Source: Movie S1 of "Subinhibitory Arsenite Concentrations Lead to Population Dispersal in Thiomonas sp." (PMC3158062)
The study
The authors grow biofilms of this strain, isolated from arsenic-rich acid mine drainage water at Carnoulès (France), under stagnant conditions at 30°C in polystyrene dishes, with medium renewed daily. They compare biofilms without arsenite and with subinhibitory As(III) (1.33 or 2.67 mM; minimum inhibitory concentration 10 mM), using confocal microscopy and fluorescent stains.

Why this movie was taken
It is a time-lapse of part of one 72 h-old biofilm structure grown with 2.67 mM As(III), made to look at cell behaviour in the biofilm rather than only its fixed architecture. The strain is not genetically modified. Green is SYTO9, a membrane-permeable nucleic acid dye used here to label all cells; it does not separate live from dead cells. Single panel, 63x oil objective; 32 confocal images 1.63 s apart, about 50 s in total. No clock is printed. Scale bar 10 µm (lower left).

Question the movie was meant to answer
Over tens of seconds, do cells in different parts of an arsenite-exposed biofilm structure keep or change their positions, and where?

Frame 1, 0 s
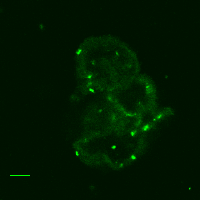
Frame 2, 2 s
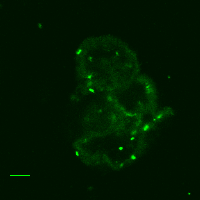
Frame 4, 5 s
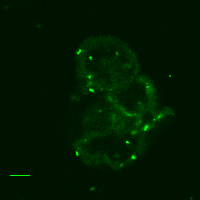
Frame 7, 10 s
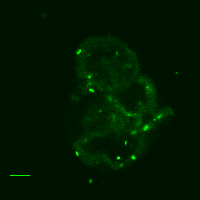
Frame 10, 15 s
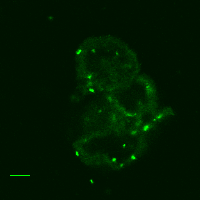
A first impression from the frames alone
Free cells inside enclosed cavities, with firmly held cells a few micrometres away in the walls. Seen: bright wall cells keep their positions throughout, while cells in three enclosed spaces translate, turn and leave focus between frames. In the pocket, a moving cell and a fixed one lie within about 3 µm. Inference: the structure is a hollow shell with a sharp gel-to-fluid boundary, possibly holding cells that have lost adhesion before dispersal. Most steps fit Brownian motion, so a released state does not require swimming. No escape is seen and there is no arsenite-free movie, so neither dispersal nor an arsenite effect is shown.

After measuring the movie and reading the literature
Loose cells wander inside hollow biofilm chambers
In one arsenite-grown Thiomonas biofilm, cells in the walls stay put while a few cells in hollow chambers wander about; the movie shows no clear swimming, but it cannot tell passive jiggling from weak self-propulsion.

What could not be tested comes first. There are no beads, killed cells, z-stack or arsenite-free movie, so sealed cavities, release from the wall, an arsenite effect and the source of the motion remain open.

A biofilm wall holds its cells in matrix; a hollow inside it may let cells loose. The pixels show both in one structure. All 28 persistent spots measured stay in place, the brightest within a few hundredths of a micrometre. Five tracks in three cavities move 1-4 µm between frames, a mean-square displacement about a thousand times that of bright wall cells. These may be only four cells. The upper-lobe cell is seen only in the first 14 frames and the pocket cell from about frame 15, caged by its walls.

What kind of motion is it? The two cells sharing the lower cavity move independently, so no current carries them. None of the five tracks shows sustained runs. Swimming at 5 µm/s would have been detected in simulation. Each track's confidence interval overlaps what I calculate for passive rods. But the evidence is not one-sided. The three lower-cavity tracks are faster than four cells in open medium (0.73 against 0.39 µm²/s, p=0.015, chosen afterwards), and their typical step is larger than in any passive simulation average, although the cells are re-found as often as passive ones. Passive diffusion and weak propulsion are about equally credible.

The second movie, at seven days, also shows wandering cells beside fixed masses, without clear enclosure or clear net outward movement.

The paper already reports the core finding. Figure 5 shows this very structure and its text calls the cells 'highly motile' and 'swimming'. I found no speed, wall-cell or Brownian measurement. Its example track appears to include a 7.8 µm leap between frames 22 and 23. This single step is essentially impossible for diffusion; I infer a swap between two cells, about 70%, but a swimming burst would also explain it. A later paper on the strain found a flagellum yet no soft-agar motility with or without arsenite, which favours a passive reading without proving it for voids.

The architecture is a known kind: P. aeruginosa has an immobile wall around a matrix-free cavity with swimming cells before dispersal (PMC2654510).

So the observation is confirmed and largely published. The hollow-shell reading holds in one plane only. What remains is a caution: this movie does not demonstrate swimming, and does not rule out weak swimming. Fast imaging with beads and killed cells would decide.

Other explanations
(1) Swimming, as the paper says. Sustained fast swimming (≥5 µm/s) by the tracked cells, about 5%: 0 of 5 tracks show it, and it would be detected. Weak or intermittent propulsion, about 40%: for, high lower-cavity D and rms 2.23 µm; against, high re-find share, no persistence, upper and pocket tracks no faster than outside. Swimmers crossing the plane within one frame would be missed.

(2) The 7.8 µm leap (1 event) is an identity swap, about 70%. For: Brownian probability 1e-7 to 3e-6 at D 0.6-0.74; B, lost at frame 16, reaching C has p 0.02-0.12. Against: if cells can swim, a brief burst of 4.8 µm/s explains it. Not decidable at 1.63 s intervals.

(3) Shared flow: against, A and B uncorrelated (1 pair). <5%.

(4) Gaps open to the medium above or below. For: cells change focus; one plane only. Against: closed rims in plane, rings in Figure 3A. About 35%.

(5) Trapped planktonic or dead cells rather than released ones: SYTO9 cannot tell, 0 releases clearly seen. About 40%.

(6) Noise, drift or repeated frames: excluded.

Rivals 4 and 5 can hold together with the best explanation.

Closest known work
Nearest: PMC3158062 (source, opened): same movie and cells, called swimming, motion not quantified.

PMC2654510 (P. aeruginosa, 2009; passages opened): 'immobile cluster wall' around a matrix-free cavity with swimming cells before dispersal, linked to cell death and lysis. Same layout; differs in species, no arsenite, numerous swimming cells.

PMC5481541 (Thiomonas, 2017; passages opened): CB2 has a flagellum but no soft-agar motility with or without As(III); cites the 2011 dispersal claim.

PMC9273218 (eLife 2022; passages opened): modelling of swimmers invading another species' biofilm.

PMC10746223 (search abstract only): native dispersion leaves central voids.

Left as new: only the measured motion (no resolved swimming in 5 tracks) and the doubtful leg in Figure 5B.

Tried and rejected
Drift, repeated frames, bleaching: none. Shared flow: not supported. My first statement that mobility is the same inside and outside is withdrawn: true for upper and pocket tracks, not for the lower cavity. The first simulation re-found only 0.61 of passive cells against 0.88 in the movie, so its focal depth was wrong; rerun with other depths and cell numbers, it agrees on the re-find share but the real rms step stays high. Middle cavity: 1 weak detection, no claim. S2 outward movement: +0.23±0.08 µm/step within 5 µm, -0.12 to -0.28 farther out; the near value is biased by the structure's edge, counts are flat: no net dispersal shown, none excluded. S2 tracking discards steps >4 µm; the uncensored pair test found no excess beyond 4.5 µm but could miss cells moving >20 µm per frame.

